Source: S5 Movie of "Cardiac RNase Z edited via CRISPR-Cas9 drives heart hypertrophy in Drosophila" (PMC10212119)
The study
The authors use heart-restricted CRISPR-Cas9 to knock out the tRNA-processing enzyme RNase Z in cardiomyocytes, with or without a Cas9-resistant RNase Z transgene (wild type, or carrying a variant matching one found in cardiomyopathy patients), and examine heart structure and function.

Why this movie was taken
It shows the beating heart of a living 7-day-old adult, genotype tinC-Cas9>gZT494I: endogenous RNase Z is targeted in cardiomyocytes, leaving them only the T494I variant (human ELAC2 T520I). S3 Movie is the wild-type-transgene control and S4 Movie the F155L variant. Imaging is label-free optical coherence microscopy; grey level is backscattered light, with no fluorescent marker. Single panel: repeated scans of one transverse plane near abdominal segment A1, the fly glued to a slide with its dorsal side exposed. Acquisition was about 126 frames per second; whether the file keeps every frame or plays in real time is not stated. A scale bar is drawn but its length is not given.

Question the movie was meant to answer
How does the size of the heart lumen change between relaxation and contraction in this genotype, for comparison with the control?

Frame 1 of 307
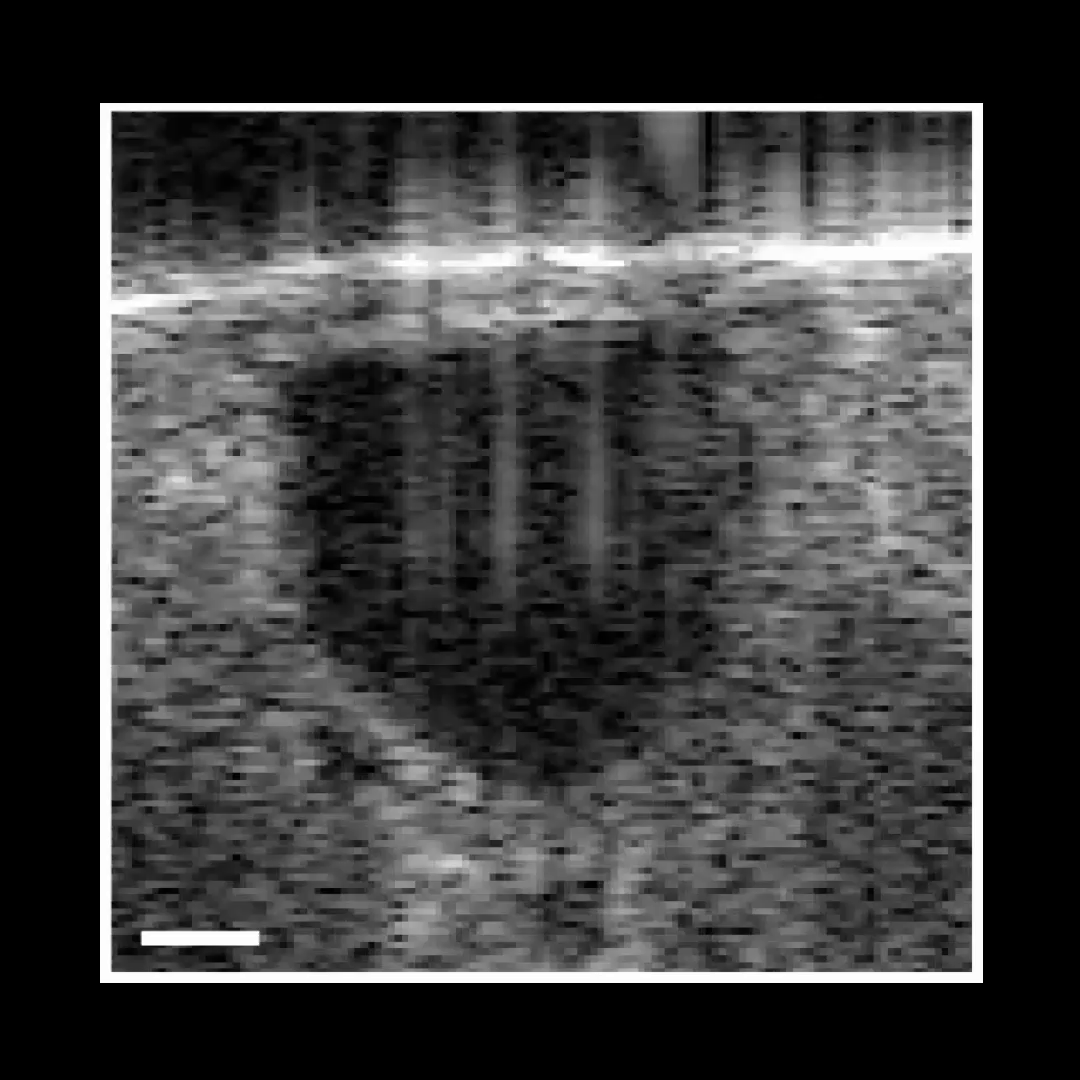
The adult fly heart is a tube along the dorsal midline, its wall a single layer of paired, striated cardiomyocytes with longitudinal muscle beneath it. The beat starts within the heart muscle itself. Circumferential myofibrils squeeze hemolymph out, and relaxation, helped by elastic recoil and attached alary muscles, lets the tube refill through its ostia. Near A1 it widens into the conical chamber, the plane cut here.

RNase Z trims the 3′ ends of tRNA precursors in both nucleus and mitochondria, so a weak enzyme could limit mitochondrial translation and respiration in these energy-hungry cells. Here the cardiomyocytes depend on the T494I variant, and the movie tests how far they can open and close the lumen.

At this moment the chamber appears open, probably at or near relaxation: weakly scattering hemolymph fills a broad cavity just under the bright dorsal cuticle, nearly four scale bars wide and tapering ventrally. Brighter surrounding tissue marks its edge, but the thin muscle wall cannot be cleanly separated from neighbouring fat and pericardial tissue, so wall thickness is uncertain. The vertical streaks in the lumen continue above the cuticle, so they are reflection artefacts rather than internal partitions. One frame cannot establish enlargement or the phase of the beat; later frames must show how far the walls move inward.

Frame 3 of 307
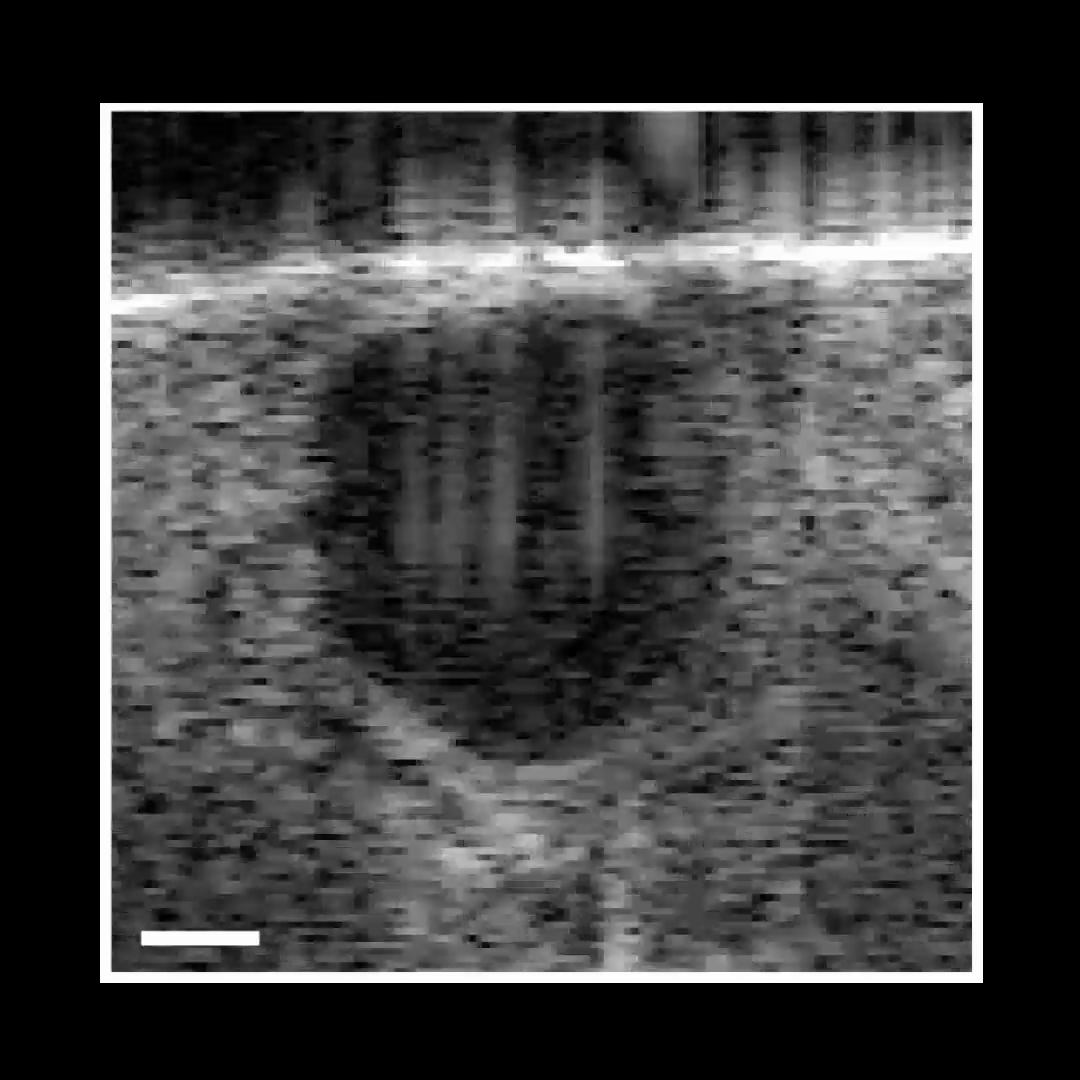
The cardiomyocytes have probably begun a contraction. The lumen holds at full width between the first two frames, then narrows by about a tenth in a single frame step, from roughly 4.1 to 3.6 scale bars, as both side walls move inward and the ventral tip rises about 0.2 bar and rounds off. Walls and floor move together, so this looks like wall movement rather than speckle, and it supports the earlier guess that the chamber started near relaxation. If every recorded frame was kept, the step took about 8 ms.

In insect heart muscle, an action potential raises cytosolic calcium, which lets myosin pull on actin and shorten the circumferential myofibrils. That would tighten the ring and push hemolymph along the tube.

The roof does not descend. It shifts slightly toward the cuticle, perhaps because the heart is suspended dorsally, so part of the floor's rise may be the whole tube moving. A band beneath the ventral flank becomes clearer, possibly the ventral longitudinal muscle. The lumen is still wide, so the strength of this T494I heart's contraction cannot yet be judged.

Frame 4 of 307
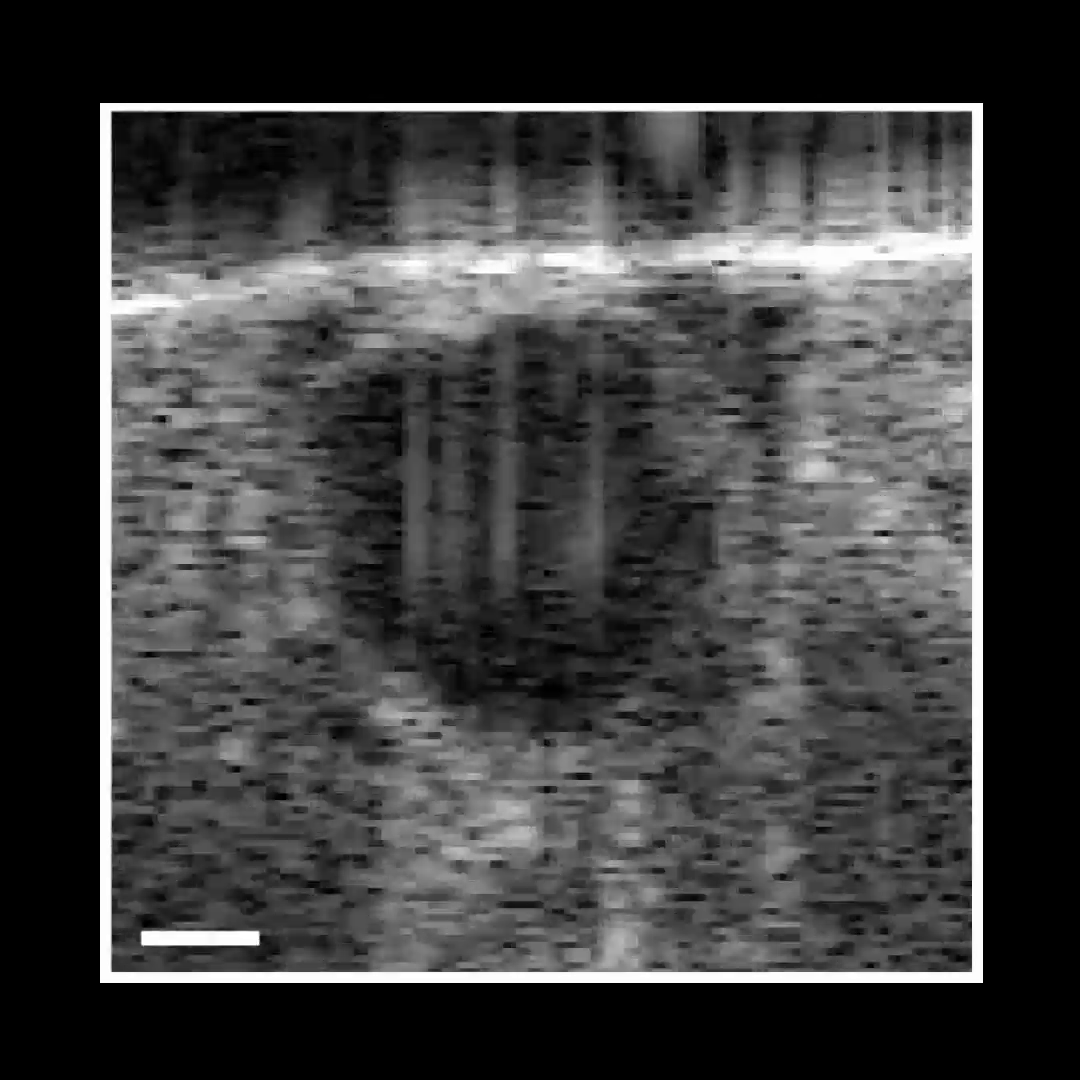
The cardiomyocytes are still shortening, and the chamber is now being squeezed from more sides. In a single frame (about 8 ms if none were dropped) the floor rises by roughly a fifth of a scale bar, one ventrolateral wall swings inward, and the lumen narrows slightly. This second step in the same direction strengthens the reading of systole.

Part of the roof now comes down too, with brighter tissue thickening beneath the cuticle, so the squeeze is no longer just a lifting of the floor and sides toward a fixed roof. Small dark gaps appear beside both dorsal shoulders of the heart. They may be pericardial spaces that fill with hemolymph as the wall pulls away from the body wall, though speckle could contribute.

The band I tentatively called ventral longitudinal muscle has become less distinct, so that identification is weak. The lumen is still more than three scale bars wide and narrowing has slowed, so either end-systole is close and much hemolymph will stay behind, or the squeeze has further to go.

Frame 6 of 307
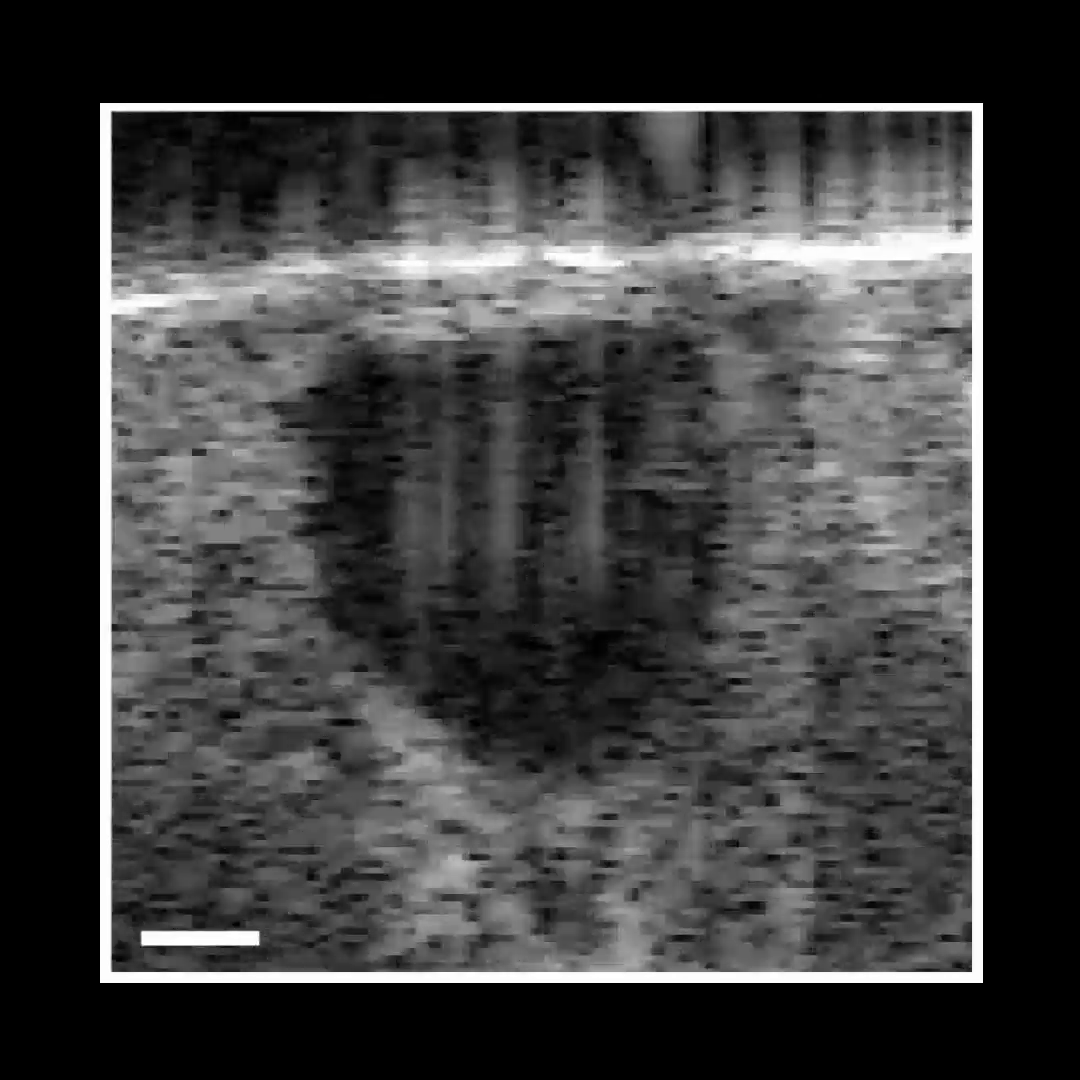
The cardiomyocytes have stopped shortening and are now relaxing, so the chamber refills. The squeeze is held for about one frame, with the lumen near 3.4 scale bars and one flank still edging inward while the floor has already begun to sink. The floor then descends to about a third of a bar below its highest position and narrows to a tip again, while one side wall and both dorsal shoulders move outward. The roof stays low and flattens. The dark gaps beside the shoulders shrink or merge with the lumen, which fits pericardial spaces closing as the wall returns.

In muscle generally, SERCA pumps calcium back into the sarcoplasmic reticulum, using ATP, and myosin lets go; elastic recoil of the wall and its attachments then probably reopens the tube. Adult alary muscles are drawn in segments A2–A5 (PMC10822924), so near A1 any pull from them may be indirect.

This squeeze bottomed out with the lumen still over three scale bars wide. That suggests weak shortening, though one beat and no control prove little. A turnaround within two saved frames would be very quick if every recorded frame was kept, so frames may have been dropped.

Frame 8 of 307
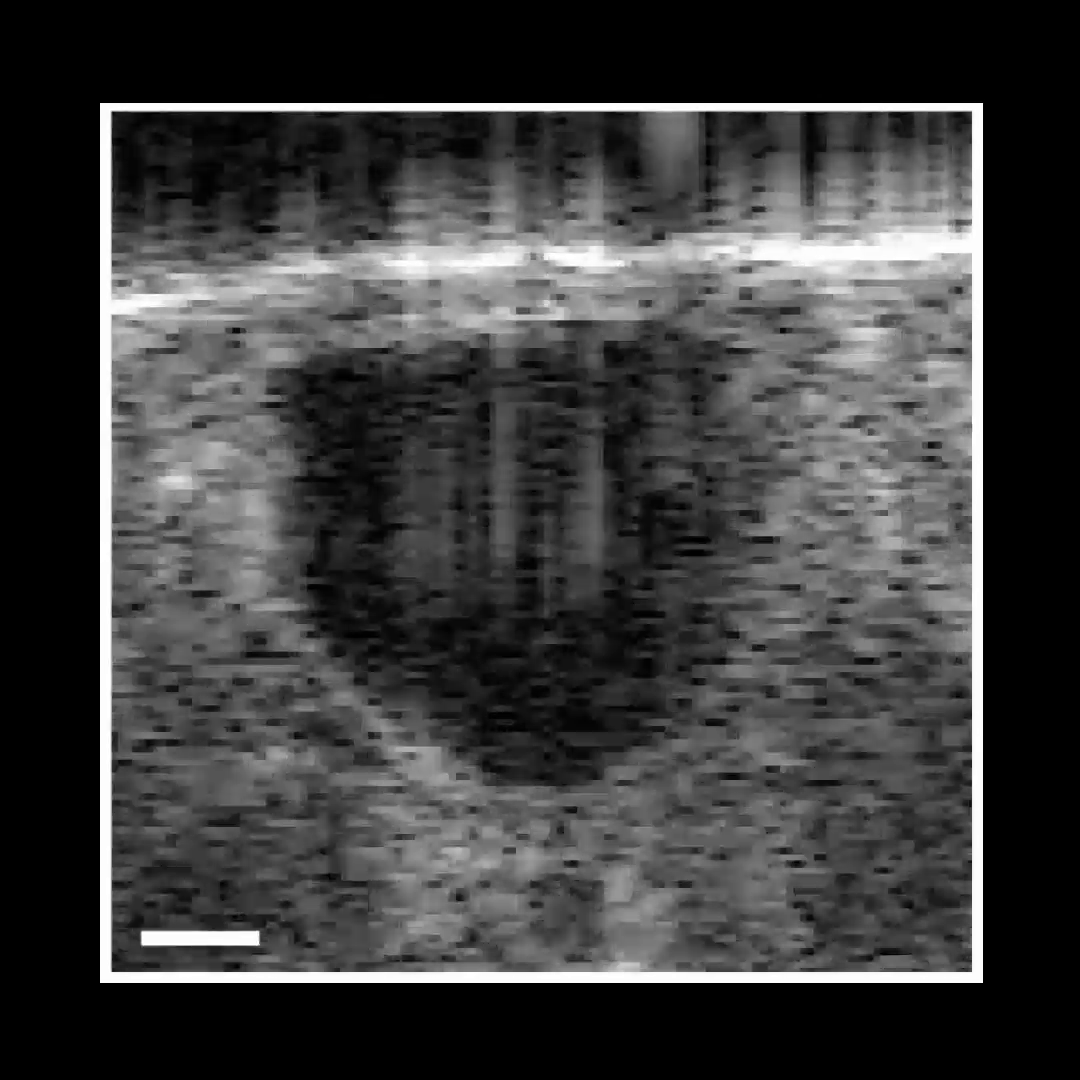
The cardiomyocytes are still relaxing and the chamber keeps filling, now mostly sideways. Both side walls move outward, taking the mid-chamber width from about 3.6 to 4 scale bars, about what it was at the start, and most of that comes in the first of these two frames. The floor sinks by only about a tenth of a bar and is already at its resting level, and the roof hardly moves. With myosin letting go, elastic recoil of the wall and surrounding tissue probably pulls the flanks apart, drawing hemolymph in through ostia not visible here.

The bright band under one ventral flank moves out with the lumen edge and thins into a continuous line. It is therefore probably heart wall or attached ventral muscle being stretched, though speckle limits this.

The width changed by only roughly 15–20% over this beat, again suggesting weak shortening. But seven frame intervals at full rate is about 56 ms, or 18 beats per second, against about 6.5 per second in intact day-old adults imaged by the same method (PMC4565115). Skipped frames or an incomplete twitch therefore remain likely.

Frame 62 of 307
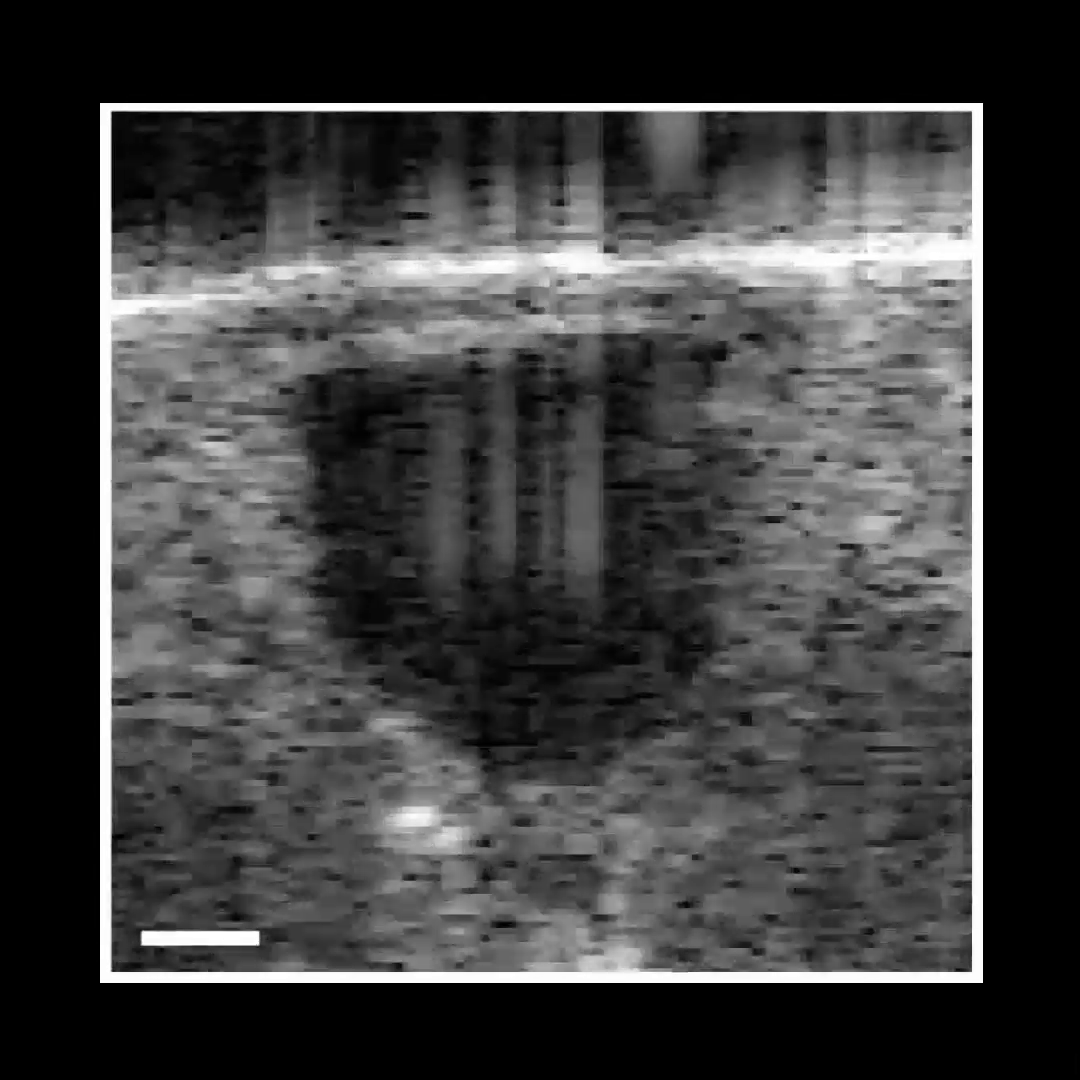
The heart keeps beating steadily, and the cardiomyocytes are now relaxing partway through a refill. In the beat just completed, the chamber narrowed from nearly four scale bars over three frames, its floor rising by a little over 0.4 bar, then widened again over the next two to roughly 3.6 bars. Its fullest width still roughly matches that in the first frames, so the chamber has not visibly dilated or lost tone.

The narrowing is about 15% low in the chamber and nearer a quarter higher up, where one flank draws away from the body wall, so about a fifth overall. The rounded, plainly open lumen at greatest squeeze suggests incomplete emptying, although only the control can show whether that is abnormal. The roughly seven-frame repeat makes a one-off incomplete twitch unlikely, so skipped frames probably explain the implausible rate.

The dark gap beside one dorsal shoulder opens again as the wall pulls inward. That recurrence supports a hemolymph-filled pericardial space, though a trace remains during this refill.

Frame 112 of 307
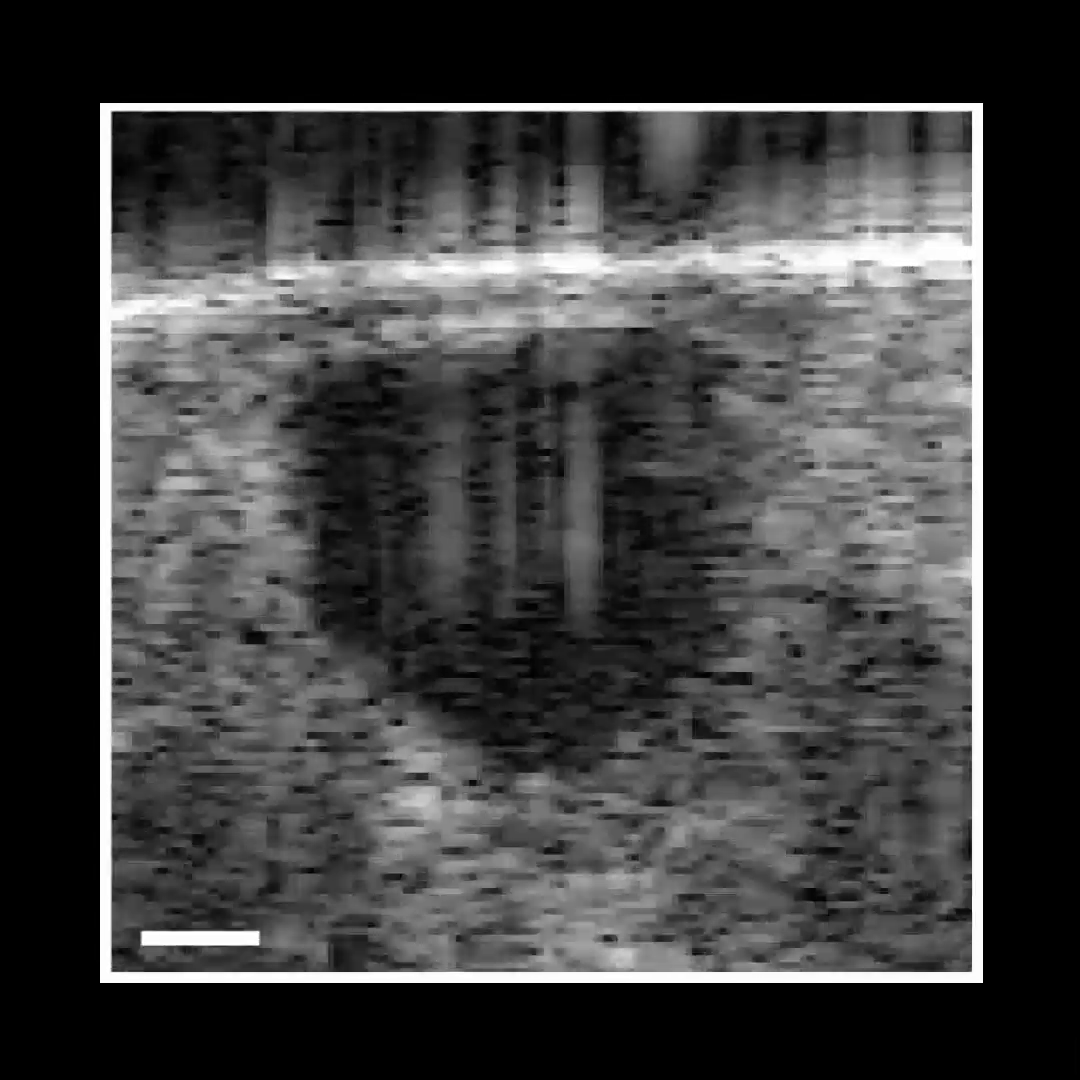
The cardiomyocytes keep a regular rhythm and the chamber returns to much the same size, with no sign of progressive dilation, stiffening or fatigue. Over the latest beat, the lumen narrows across about three frames, from nearly four scale bars to a little over three, while its floor rises by almost half a bar. It then reopens over a similar number of frames. Narrowing is again near a fifth, and the cavity stays wide open at greatest squeeze.

Refilling has an order: the floor is nearly back down before the side walls finish moving out, as in the first beat. The ventral attachments may recoil sooner than the flanks, though this is a guess.

The space beside one dorsal shoulder again opens during contraction and shrinks during refill, strengthening its reading as pericardial hemolymph. Steady beating suggests that ATP supply and calcium cycling keep pace over this short recording, but it does not show that mitochondria are normal.

